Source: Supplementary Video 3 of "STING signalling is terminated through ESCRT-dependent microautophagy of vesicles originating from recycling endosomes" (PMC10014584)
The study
STING is a transmembrane protein of the innate immune response to cytosolic DNA. The authors switch it on in cultured mouse embryonic fibroblasts (MEFs) and use live imaging, electron microscopy, gene knockdown and biochemistry to ask how STING is handled inside the cell afterwards and how its signalling is controlled.

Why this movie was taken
It is part of the work on ubiquitin and STING. The cells are Sting-/- MEFs stably expressing mRuby3-STING (STING tagged with a red fluorescent protein) and mNeonGreen (mNG)-ubiquitin. They are treated with DMXAA, a membrane-permeable STING agonist. Three panels show the same field: left, mRuby3-STING in grey; middle, mNG-ubiquitin in grey; right, the merge with STING in magenta and ubiquitin in green. Airyscan super-resolution microscopy, one image every 5 min after DMXAA. The printed clock (read as hours:minutes) runs from 00:00 to 01:55. Scale bar 10 µm.

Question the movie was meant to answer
Does the distribution of ubiquitin in the cell change after STING is stimulated, and if so when, where, and how does it relate to the distribution of STING?

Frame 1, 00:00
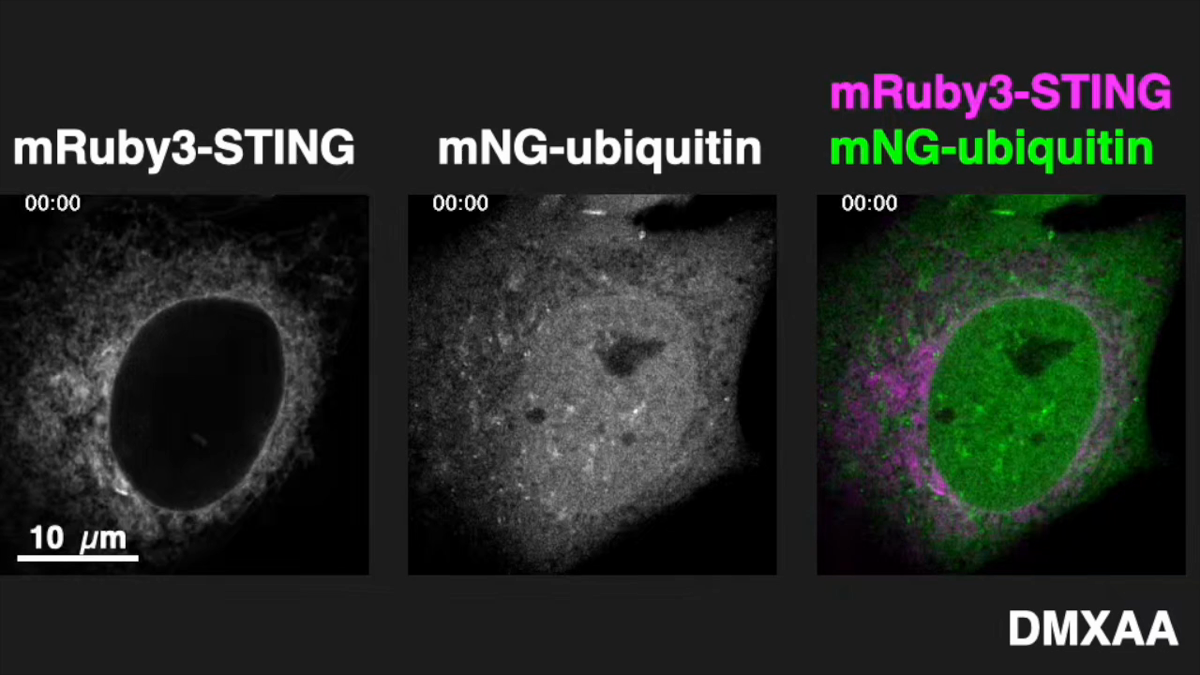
This fibroblast is at rest, with STING held in the ER and ubiquitin spread through the cell. STING is an ER membrane protein that normally binds cGAMP, the messenger made by cGAS when DNA appears in the cytosol. DMXAA fits the same pocket in mouse STING, so it bypasses DNA sensing. In other work, activated STING leaves the ER for the Golgi, recruits TBK1 at the trans-Golgi network to drive interferon signalling, then passes through recycling endosomes to lysosomes, where its degradation ends the signal (PMC12702679). Ubiquitin attached to membrane proteins can mark them for the ESCRT machinery and lysosomal delivery, so the experiment asks whether ubiquitin gathers where STING goes.

At 00:00, mRuby3-STING traces a perinuclear reticulum and the nuclear envelope, which is continuous with the ER. It is denser on one flank of the nucleus, where a short brighter strand also lies against the nuclear envelope. This may be thicker ER or a little STING already in the Golgi; there is no marker to tell. mNG-ubiquitin fills cytosol and nucleoplasm and is sparse in the nucleoli, as expected of a largely free pool plus conjugates such as ubiquitinated histones. Its small puncta, scattered all round the nucleus and inside it, do not follow STING, so they are probably basal conjugates. This is the baseline: no large STING cluster, and no ubiquitin enrichment matching STING.

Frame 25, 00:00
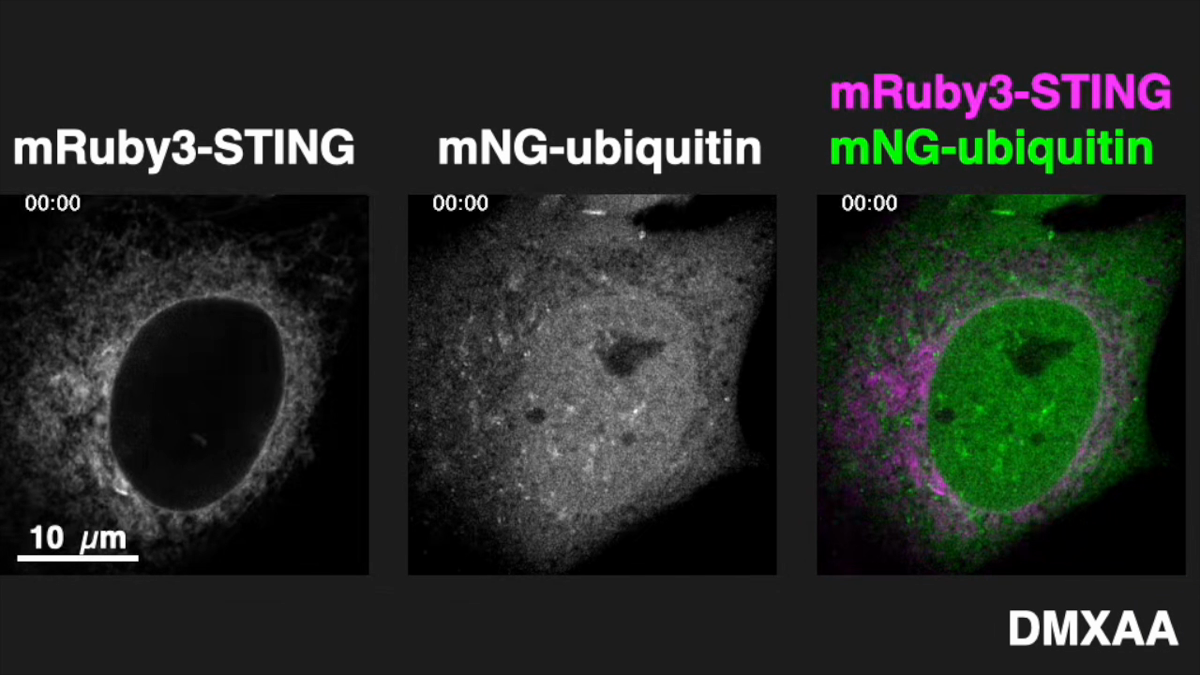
The cell has not moved on: the clock still reads 00:00, so this is the same time point held on screen, and no biological time has passed since the baseline. STING remains in the ER network and nuclear envelope, and ubiquitin remains spread through cytosol and nucleoplasm with the same scattered puncta. The unchanged pattern therefore says nothing yet about how quickly STING responds to DMXAA, nor that the puncta are stable structures. The first test comes with the next image, 5 min after the agonist. If STING starts to leave the ER, its reticular and nuclear-envelope signal should thin as a compact cluster builds beside the nucleus; the thing to watch is whether ubiquitin gathers there at the same time or only later.

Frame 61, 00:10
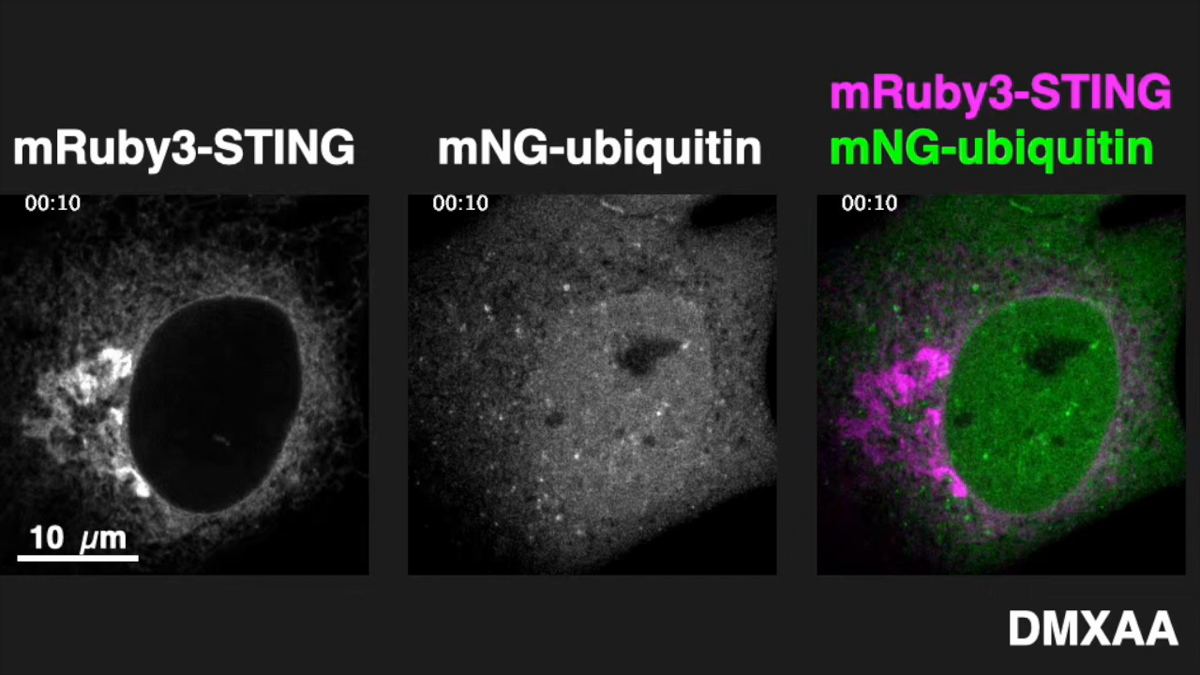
Activated STING is leaving the ER and collecting in what is very probably the Golgi. Within 5 min of DMXAA, mRuby3-STING brightens into short ribbons on one flank of the nucleus, and by 10 min these are thicker, brighter and more clumped. In other work, agonist binding makes STING oligomerise and enter COPII-dependent export from the ER, which would fit this speed and place. Export is still incomplete, because the reticulum and nuclear envelope remain labelled. The ribbons form just where STING was denser at rest, so that flank may have been the Golgi region, with some STING already there, rather than simply thicker ER.

Ubiquitin has not followed. mNG-ubiquitin shows no enrichment matching the ribbons; its cytoplasmic puncta look somewhat crisper at 10 min but are scattered, mostly away from STING, so they may be basal fluctuation. STING's arrival therefore comes before any visible ubiquitin gathering, although modest ubiquitination could be hidden beneath the free pool.

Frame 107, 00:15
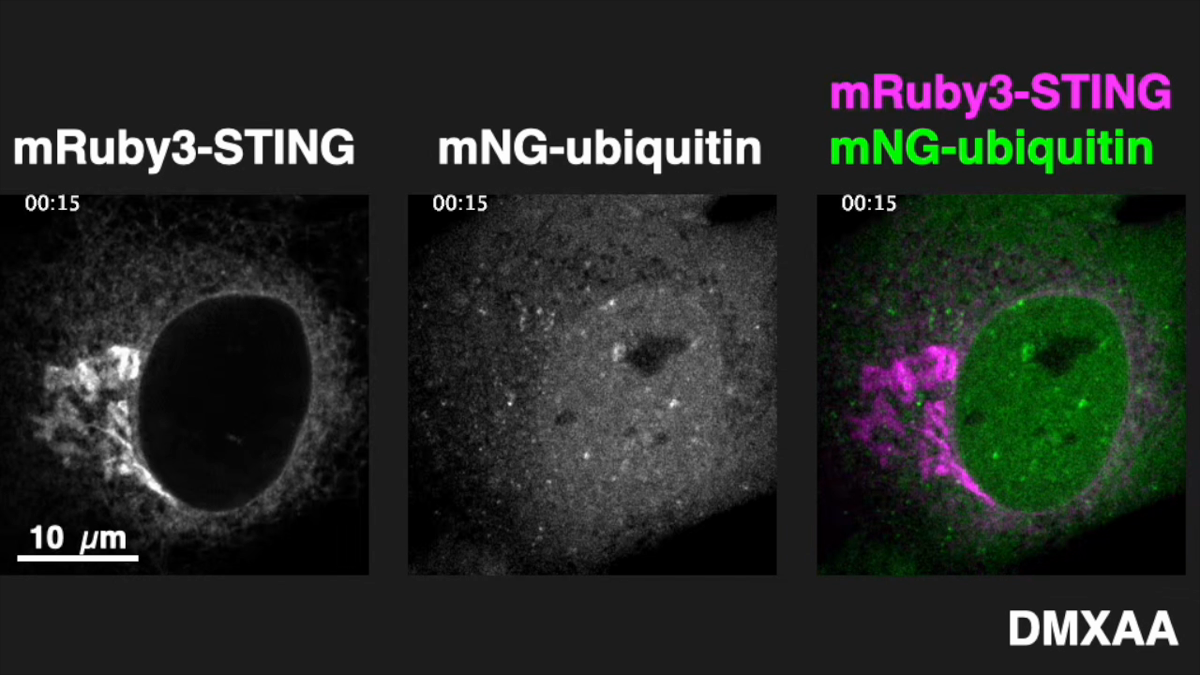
Activated STING is now settling into an organised Golgi-like ribbon while more of it probably keeps arriving from the ER. Over these 5 min the mRuby3-STING clumps resolve into linked, sharper-edged ribbons, and the clump at one end gives way to a thin strand lying along the nuclear envelope. That linked shape is what Golgi stacks seen edge-on would give, and it strengthens the Golgi reading, though no Golgi marker confirms it. The strand could be a Golgi tubule or a cisterna turned on edge; one 5-min step cannot separate remodelling from a slight change in focal plane. The reticulum and nuclear envelope still hold STING, so the ER has not been emptied.

Ubiquitin still does not follow. The mNG-ubiquitin puncta have rearranged, with a small group in the cytoplasm near the nucleus and a brighter spot beside a nucleolus, but neither lies on the STING ribbons. The crisper cytoplasmic puncta at 10 min have not built up, which favours basal fluctuation. STING's presence in this compartment is therefore not enough, so far, to gather visible ubiquitin.

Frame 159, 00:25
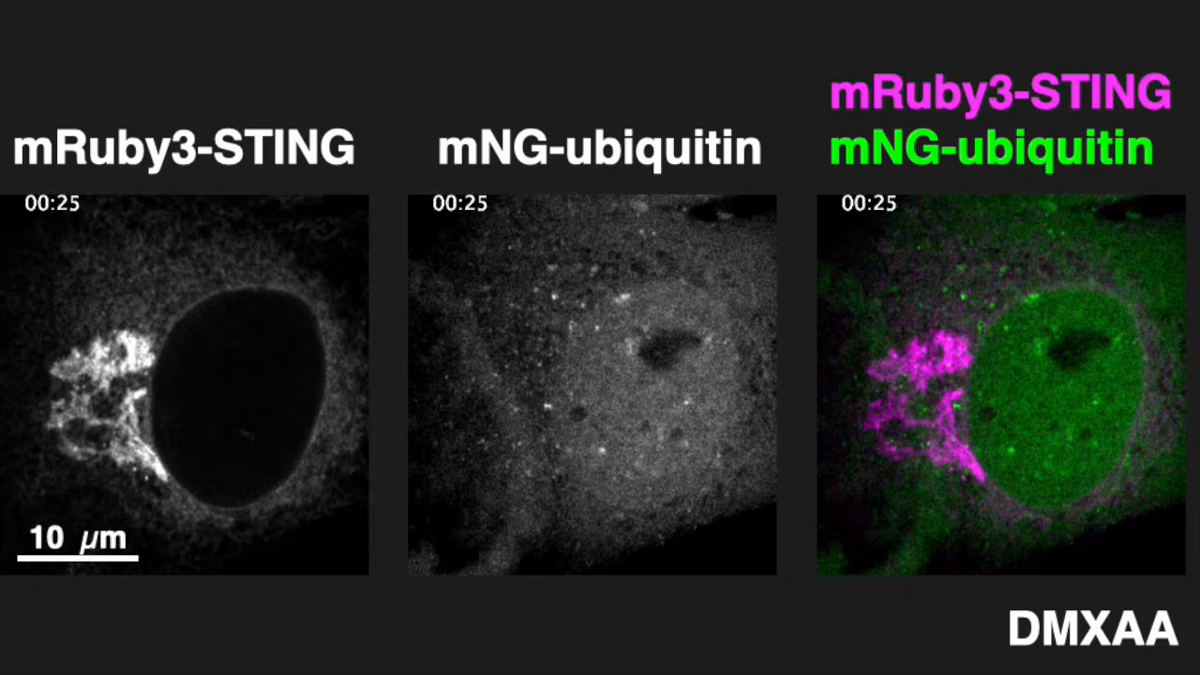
Activated STING is still concentrating in the Golgi-like compartment, and its first small carriers may now be leaving. By 00:20 mRuby3-STING forms a brighter, more continuous network with looped ribbons. By 00:25 this becomes more compact and granular, and a few tiny STING puncta appear at its margin, near the end beside the nucleus. They could be post-Golgi vesicles, as expected if STING is reaching the trans-Golgi, but arriving carriers or ribbon fragments would look the same. The thin strand along the nuclear envelope has thickened and shortened into the network, favouring real remodelling, although the cell has also shifted. The reticulum and nuclear envelope look fainter but remain labelled, consistent with partial ER depletion.

Ubiquitin has not joined STING. One mNG-ubiquitin punctum sits between the ribbons and the nucleus, but the network itself shows no matching enrichment. STING has thus been concentrated here for about 15 min without visible ubiquitin recruitment, suggesting that any recruitment needs a later step.

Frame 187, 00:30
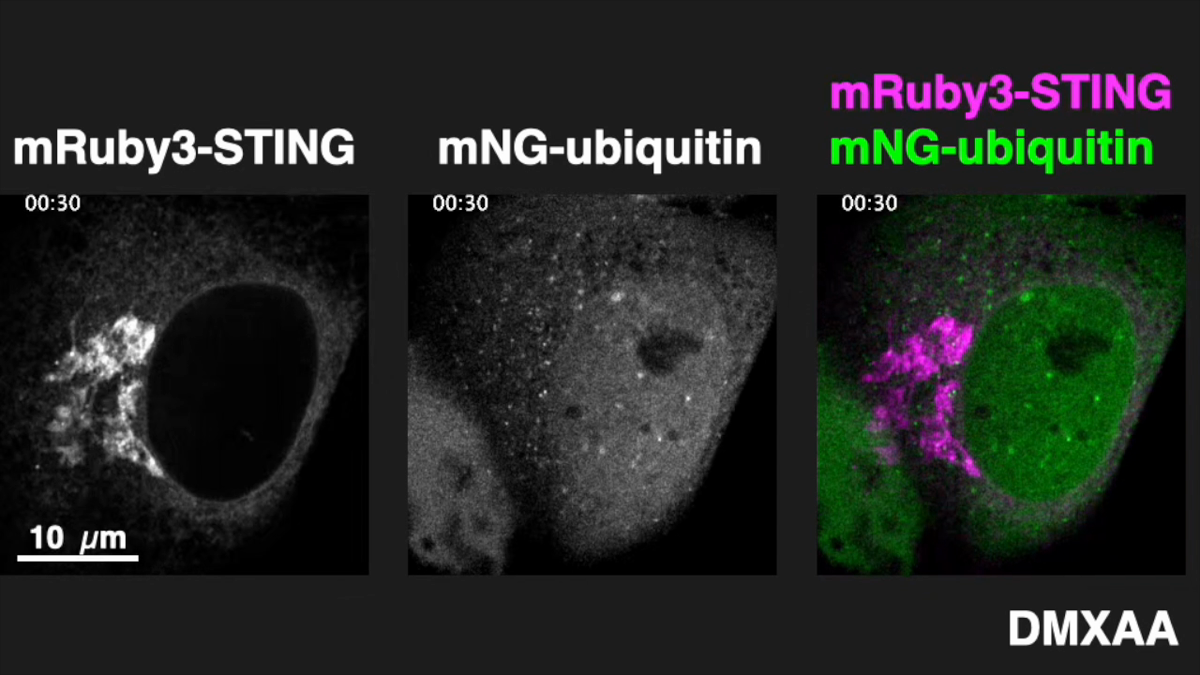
Activated STING remains in the Golgi-like compartment, which is loosening, while the ER behind it keeps emptying; ubiquitin has not yet detectably joined it. The mRuby3-STING network opens into separate clumps with thin projections. On the far side of the nucleus the ER signal is now less than half its starting level while the compartment stays bright, so transfer out of the ER explains the loss better than bleaching alone. The compartment's outer half, farther from the nucleus, dims and blurs just where a neighbouring cell's body has appeared and the cell margin has changed. The nucleoli look much as before, so local displacement of the cell edge is a better explanation than a focal shift of the whole cell, and breakup into carriers is not needed.

Fine mNG-ubiquitin puncta are somewhat more numerous in the cytoplasm, and a few lie on or against the STING ribbon nearest the nucleus. Only about a third of puncta meet a STING peak, however, which is no more than chance placement in this crowded region would give. If conjugation on STING has begun, it is not yet visible. The large ubiquitin-rich area touching the outer ribbons is probably the neighbour's nucleus, given its nucleolus-like gaps and lack of STING, not recruitment.

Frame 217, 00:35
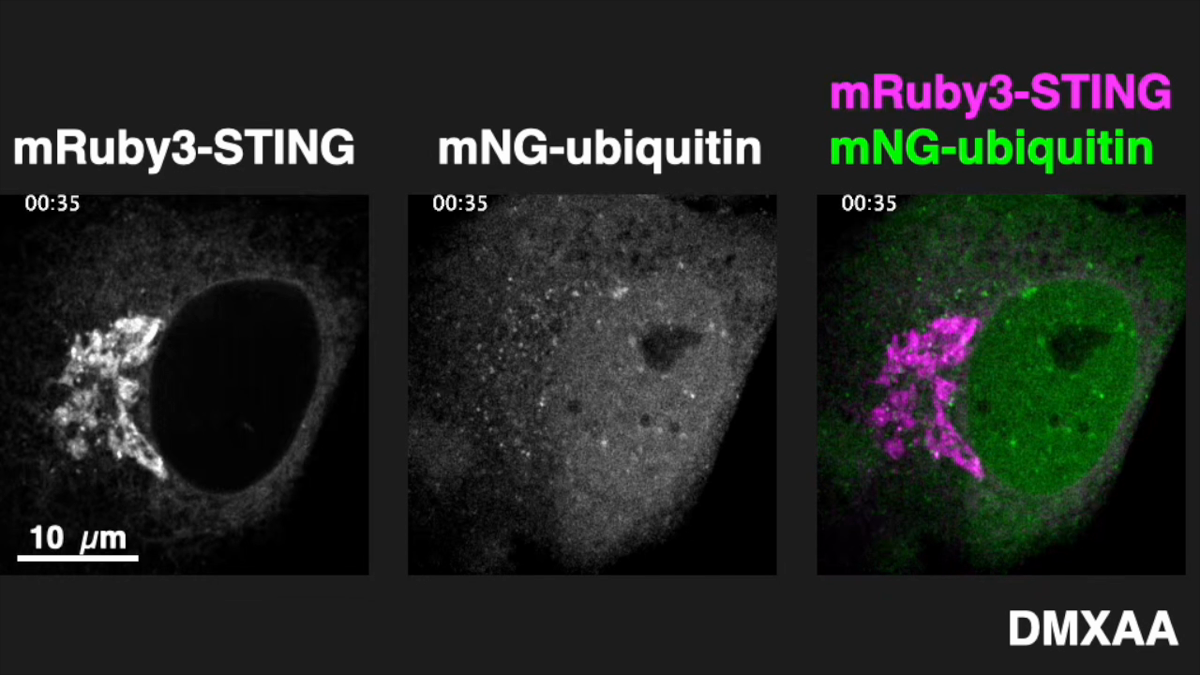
Activated STING still sits in the Golgi-like compartment, and the brighter ubiquitin puncta now give the first hint of favouring it. About 64% of the brighter mNG-ubiquitin puncta meet a STING peak, against roughly 40% expected by chance, and they lie more densely over the STING-rich zone than in the cytoplasm around it; a few sit directly on its inner edge. This could be early ubiquitination of STING or of proteins around it as it reaches a late-Golgi or post-Golgi membrane. The overlap rests on few puncta, however, and the fainter ones show no clear preference. A row of puncta along the nearby nuclear margin carries no visible STING, so ordinary endosomes crowding around the Golgi could also explain it.

The mRuby3-STING network is more compact and granular, and its outer half has become sharp and bright again just as the neighbour's nucleus drops out of the image. The nucleoli have hardly changed, so the dimming at 00:30 was probably a local effect of the neighbour pressing on or overlapping this edge. STING has not dispersed, and the ER and nuclear envelope remain faintly labelled.

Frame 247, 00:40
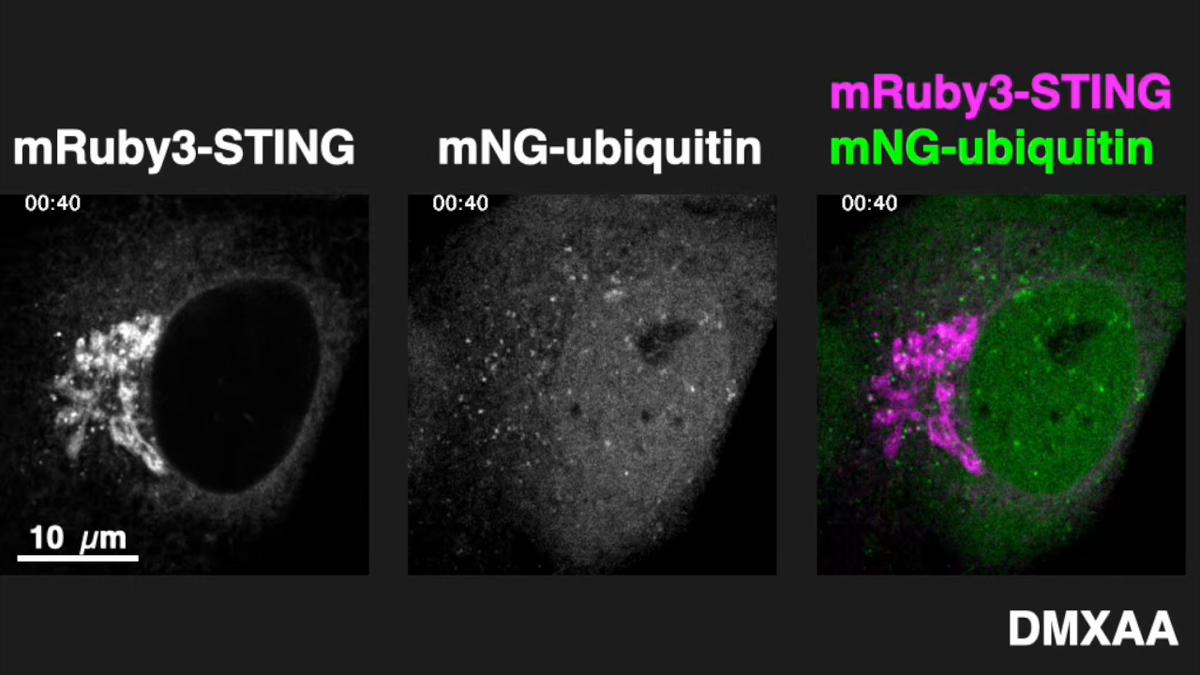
Activated STING is probably beginning to shift from ribbon-like Golgi membrane into small, rounded carriers, while ubiquitin puncta brighten nearby without yet matching them reliably. The mRuby3-STING ribbon nearest the upper nuclear flank breaks into bright granules, and more separate STING puncta lie along the compartment's outer edge. The lower ribbon keeps a looped, Golgi-like outline, so the change is uneven, which argues against a focal shift as the whole cause. Budding from the trans-Golgi would fit, though ribbons breaking up in place would look similar.

The mNG-ubiquitin puncta near STING are somewhat fewer but larger and crisper, and several overlap granules within the upper clump or sit on its outer margin. Counted together, though, they meet STING peaks hardly more often than chance placement would, so the preference seen at 00:35 is not yet steady. What does stand out is place: bright puncta are about three times denser over the STING compartment than around it. Conjugates may therefore be collecting in this region, on membranes close to STING, before they mark STING bodies themselves. Most STING still lacks visible ubiquitin, and a group near the nuclear margin carries no visible STING.

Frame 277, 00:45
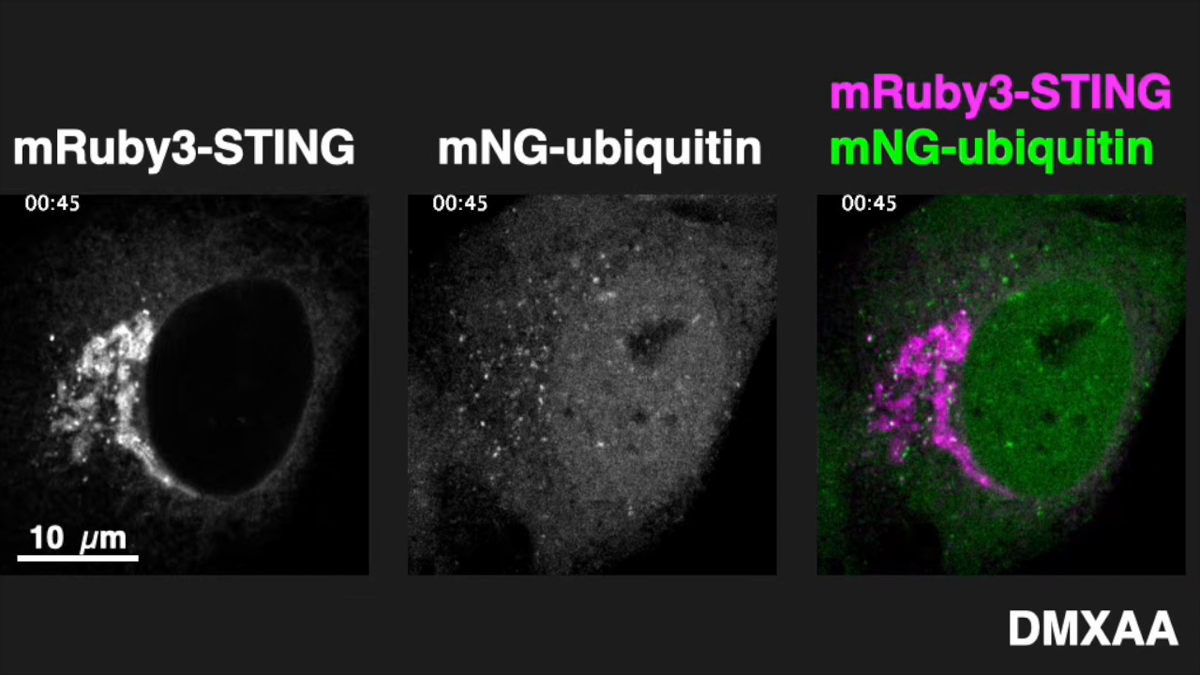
Ubiquitin is now gathering more clearly on STING-containing membranes, though only at discrete points. More mNG-ubiquitin puncta crowd the STING side of the nucleus, and several coincide with mRuby3-STING: along the inner ribbon, in the outer clumps, and in an isolated punctum beyond the compartment's outer edge. That separate double-positive spot would fit a post-Golgi carrier or endosome holding STING with ubiquitin conjugates, but overlap cannot show that STING itself is modified. Most of the ribbon still lacks visible ubiquitin, so conjugation or retention may be confined to small membrane domains, perhaps exit sites or adjoining endosomes.

The Golgi-like compartment persists. Its upper clump joins the lower ribbon in a more continuous band, and the looped lower end becomes a tapering strand along the nuclear envelope, through remodelling or a small focal shift. The granules at 00:40 were therefore not a steady breakup into carriers, as I had suggested; STING export looks piecemeal.

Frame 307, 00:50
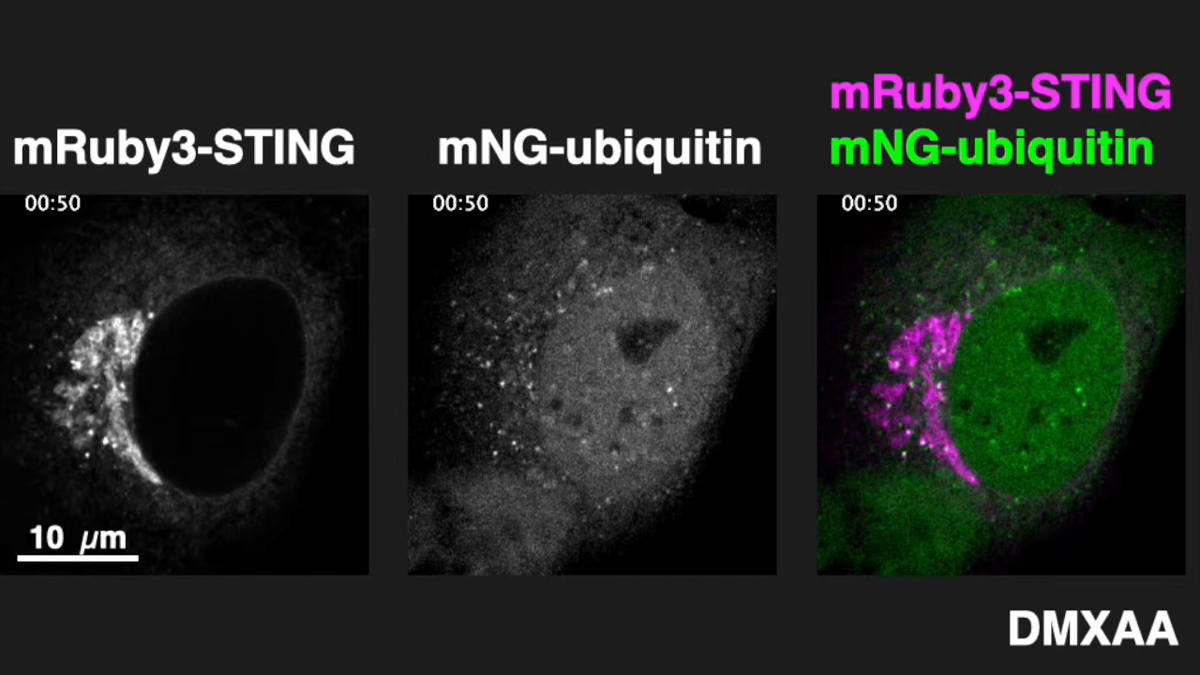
Activated STING now appears in several small, round bodies beside the Golgi-like compartment, and ubiquitin coincides with some of them. At 00:50, bright mRuby3-STING puncta lie in the gap between the outer clumps and the perinuclear ribbon and along the lower outer edge; several also carry mNG-ubiquitin. Their rounded form suggests post-Golgi vesicles or endosomes, where conjugated cargo could be gathered for sorting, although domains on the trans-Golgi remain possible. Ubiquitin still marks points rather than the ribbon as a whole, which fits a step late in STING's route rather than its arrival at the Golgi.

The compartment itself draws in toward the nucleus, its outer clumps now reaching about 5.3 µm from the nuclear envelope instead of 6.3 µm, and they look dimmer and smoother. More small nucleoli are visible than at 00:45, so the plane through the cell has moved slightly, which could explain part of this and could have brought some bodies into view. STING leaving the outer cisternae, or the Golgi being reshaped as the cell outline changes, would do the same. The isolated double-positive spot seen at 00:45 is no longer evident, and puncta at the upper nuclear margin and inside the nucleus still lack STING.

